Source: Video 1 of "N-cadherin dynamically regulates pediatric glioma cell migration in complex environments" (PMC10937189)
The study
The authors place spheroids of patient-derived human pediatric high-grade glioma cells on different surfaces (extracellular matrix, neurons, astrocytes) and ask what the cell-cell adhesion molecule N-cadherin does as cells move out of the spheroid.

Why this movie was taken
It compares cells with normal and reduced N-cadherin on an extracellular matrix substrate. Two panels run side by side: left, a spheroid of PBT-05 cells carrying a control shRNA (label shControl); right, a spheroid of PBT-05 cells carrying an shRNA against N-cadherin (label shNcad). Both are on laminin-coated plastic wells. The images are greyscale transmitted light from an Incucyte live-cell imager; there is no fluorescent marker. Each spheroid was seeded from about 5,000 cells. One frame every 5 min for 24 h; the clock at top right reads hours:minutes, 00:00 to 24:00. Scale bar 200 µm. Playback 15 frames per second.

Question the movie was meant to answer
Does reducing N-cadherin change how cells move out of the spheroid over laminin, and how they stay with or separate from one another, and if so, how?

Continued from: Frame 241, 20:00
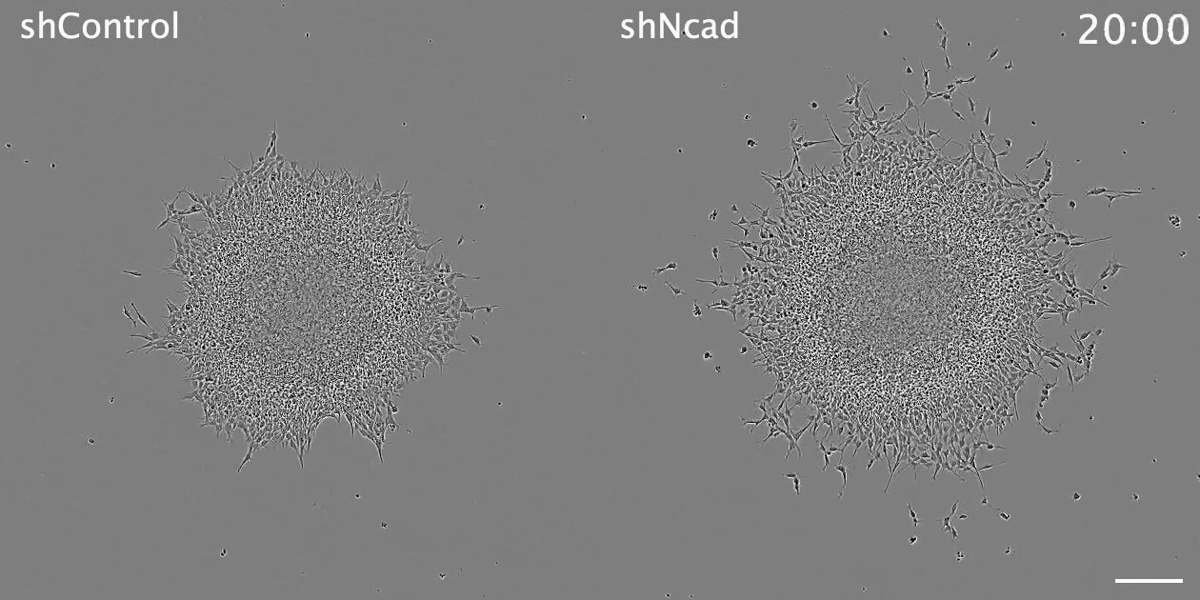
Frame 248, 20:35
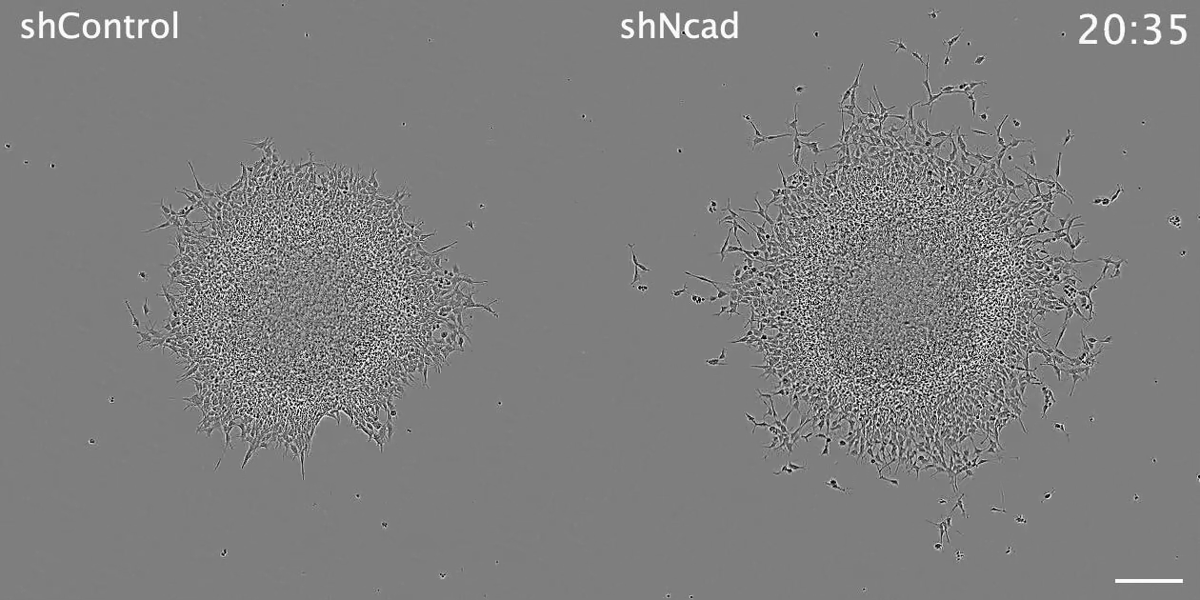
Linked N-cadherin-depleted cells can lose spread shape and regain it within minutes, so their separation from the rim is often provisional. Last time I read a curved row of compact rim cells as parting. Since 20:05 they have flattened again, and by 20:35 they form a long, thin chain linked by processes to cells near the rim. Another chain farther out stays stretched until about 20:20, then shortens to a compact cluster by 20:25, again faster than crawling and probably an adhesion release followed by contraction. The branched projection is now an open network clear of the dense edge. Beyond the opposite flank, a detached spindle probably moves outward to a compact body and extends a long process from there.

In the control, the slender prong shortens back toward its base, as expected if coupled neighbours offset its leader's traction. One detached spindle rounds up without escaping farther, while the neighbouring pair comes to touch the rim's processes. Neither dense mass clearly widens.

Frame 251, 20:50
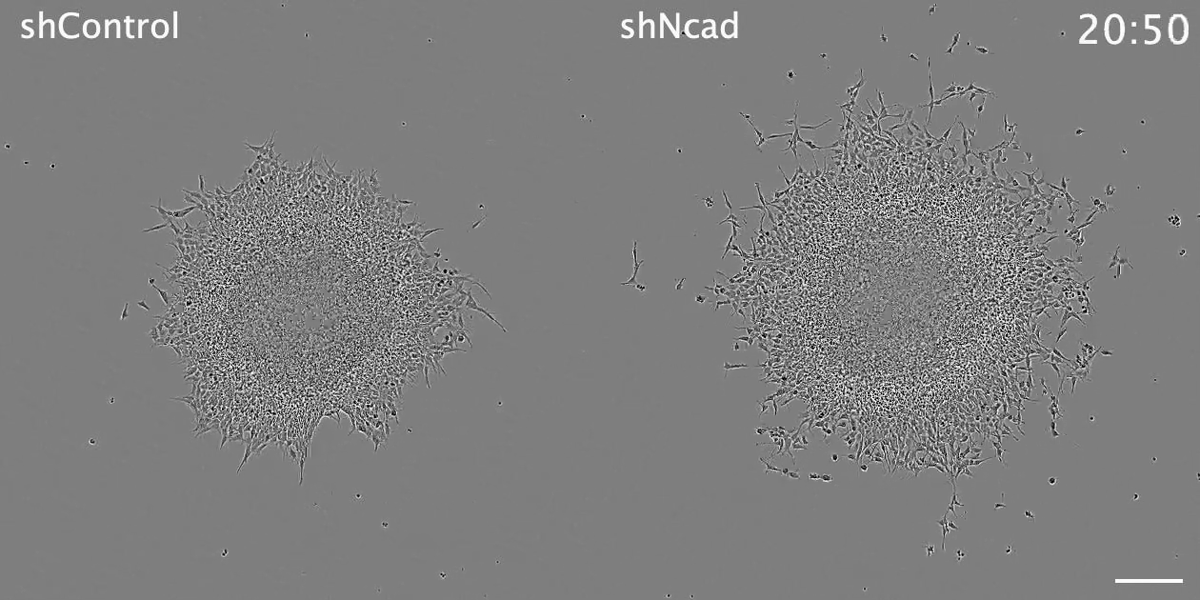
Contacts in both populations are proving reversible, even with normal N-cadherin. On one flank of the control, two spindle cells lie free by 20:45 where cells met the rim's processes at 20:35, so the contact I noted last time was brief. They stay close to the rim, and nearby fringe processes have drawn in. A prong on the opposite flank instead re-extends its tip by roughly 50 µm while keeping its base, again as expected if neighbours hold its leader.

N-cadherin-depleted cells remodel more of their border in the same 15 minutes. One branched projection parts from the rim and becomes an isolated star by 20:45, while a long process farther along the same side withdraws. On the opposite flank a rim cell's long process has gone by 20:40, within five minutes, probably through adhesion release and contraction. The distant cell that had reached the compact body keeps its long process and lengthens further, so neighbouring cells grip and let go independently. A small distal group remains joined to the rim by a thin strand, so separation is still incomplete. Neither dense mass clearly widens.

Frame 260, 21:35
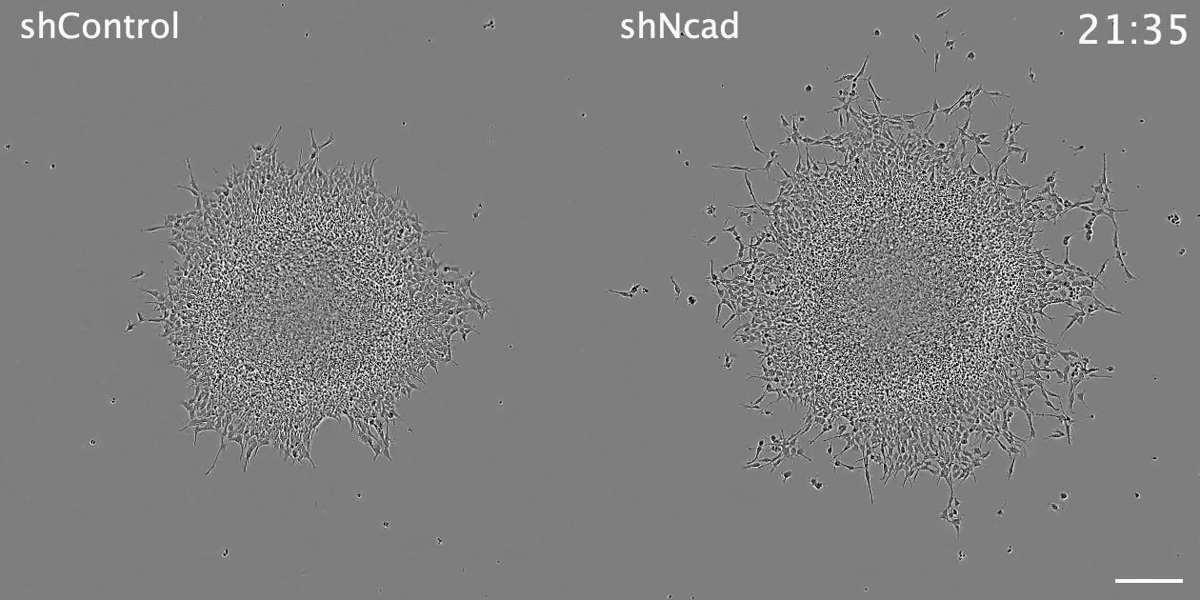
Loose N-cadherin-depleted cells are linking up again, so the border is being rebuilt as well as broken. The star that looked isolated at 20:45 spreads by about 21:10. By 21:30 a much larger network with long arms occupies that flank, apparently joining it to cells coming from the rim. Continued grip on laminin probably holds those processes taut, while residual N-cadherin or other adhesions supply the contacts.

On the opposite side, a distal spindle compacts by 21:10, then elongates by 21:30 at roughly a right angle to its earlier axis, as expected if it released and then re-polarised. The small trailing group shortens but keeps its strand to the rim, so it still hasn't separated.

In the control, the re-extended prong draws back between 21:20 and 21:30, again without shedding its leader, while fresh slender processes emerge elsewhere along the rim. One nearby free cell regains contact with the fringe. Neither dense mass clearly widens.

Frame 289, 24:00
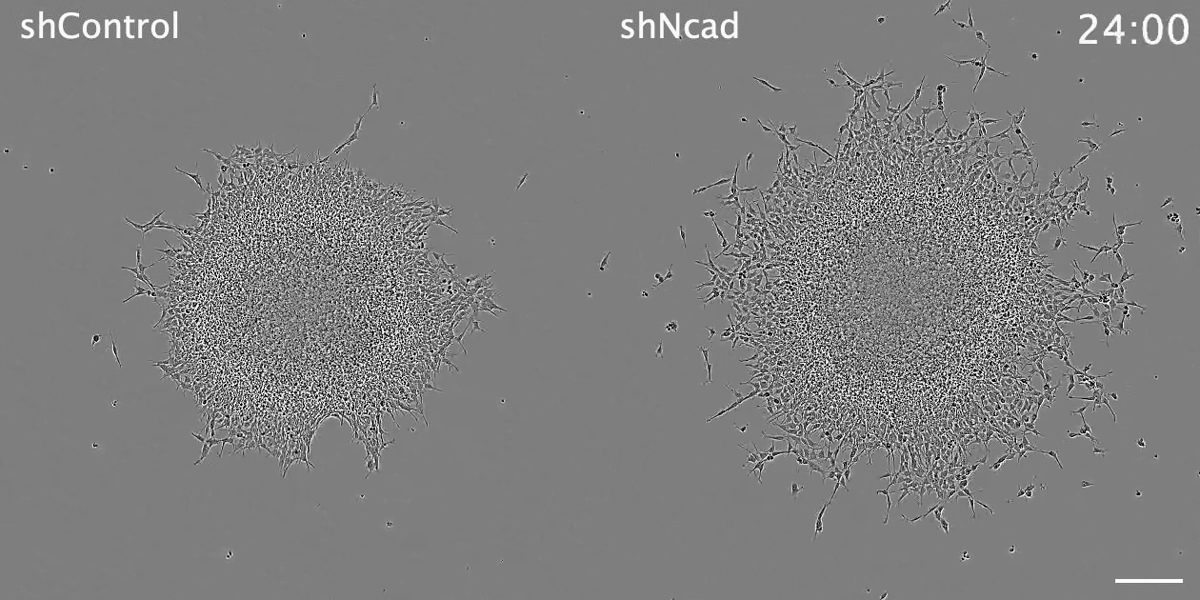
The N-cadherin-depleted front is still advancing steadily while the control's has slowed. Since 21:35 the control's dense mass gains only about 25 µm in width, the depleted one about 75 µm. Over the whole movie the dense edge moves out roughly 240 µm in the control and 300 µm after knockdown. The two keep pace for six hours; then the depleted front holds about 12-13 µm/h, while the control falls to about 6 µm/h after 18:00. Final dense widths are roughly 900 and 1,050 µm; the similar fold-gain reflects unequal starts, not equal speed. Coupled neighbours probably slow the control, though the larger depleted spheroid could also feed its front better.

Control cells still escape. One rim process, already projecting at 21:35, lengthens from about 21:50, and cells string out along it by 23:10-23:35. By 24:00 the leader is free while its follower still trails toward the rim, so traction has probably outgrown that contact. A cell already outside the rim repeatedly compacts and re-extends, and lies roughly 150 µm farther out by 24:00. The opposite flank frays into branched cells.

N-cadherin-depleted cells separate around far more of the border. Their large network breaks and reconnects, leaving star-shaped groups, some joined to rim cells, while isolated spindles lie on nearly every side. Knockdown clearly loosens cohesion. The pale cores flicker in both spheroids, so they don't show the centre emptying.

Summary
Glioma cells leave a spheroid when actin-driven protrusions gripping laminin overcome the hold of their neighbours, part of which is N-cadherin. Both spheroids were compact and attached at 00:00, then flattened and spread continuously. Dense width grew from roughly 400 to 900 µm in the control and 470 to 1,050 µm after knockdown. The fronts kept pace for about six hours; afterwards the control slowed, to about 6 µm/h after 18:00, while the depleted front held about 12-13 µm/h. Control cells advanced mainly as a packed fringe, with multicellular prongs by 18:35. Escapes were few and often undone: two early leaders were free by about 04:00, two cells let go near 11:00 but were back in contact by 12:00, others left around 12:40, 14:05 and 17:35-18:15, and fraying increased after 22:00.

Cells with less N-cadherin lay free of the rim from about 01:30. By 12:00 their outer band had loosened into spindle-shaped and branched cells, and by 18:35 linked groups had detached. Their links repeatedly broke and re-formed through 24:00. Detached cells in both populations also paused, rounded and re-spread, so some lone spindles may be re-attached strays, although three of those beside the control trace back to its rim. Division may add to spreading, but its contribution cannot be judged here.

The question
Yes for cohesion, and probably for movement. Reducing N-cadherin makes cells separate from the rim more often, around more of the border, singly or in loose, short-lived groups; control cells mostly stay shoulder to shoulder. From 09:00 on, roughly four to seven times as much cell material lies just beyond the depleted dense edge. The 12:00, 18:35 and 24:00 frames show this best. N-cadherin is not an absolute restraint, since control cells also escape, and their neighbours often regain them.

The depleted front also advances farther, about 300 versus 240 µm over 24 h, and the gap opens after the first six hours. The similar 2.2-fold widening does not argue against this, because the depleted spheroid started larger. That larger start could itself help the front, and with one spheroid per condition, no visible knockdown level and no complete single-cell tracks, N-cadherin loss is the likely but not proven cause. The movie cannot separate weaker bonds from altered integrin signalling.

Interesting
1. Some spread groups of depleted cells become compact within about five minutes (19:30-19:35, 20:20-20:25), while others re-spread. Adhesion release with actomyosin contraction is likely; division or stress is possible. I am confident of the shape change, not the cause. Test with live paxillin and myosin reporters, myosin inhibition and a nuclear marker.

2. Depleted cells re-form networks joined by long processes (21:30). Residual N-cadherin, another adhesion molecule or simple overlap could explain this. I am moderately sure cells touch, unsure they adhere. Test with complete knockout, staining for N-cadherin and other cadherins at contacts, and gentle pulling.

3. A smooth, concave bay persists in the control's border from about 16:30 to 24:00; its floor scarcely advances while flanking prongs project, so it deepens. Its edge cells might share a contractile actin cable; a patch of poor laminin is an alternative. I am confident of the bay, but the cable is a guess. Test by staining actin, phospho-myosin and laminin, then laser-cutting the edge.

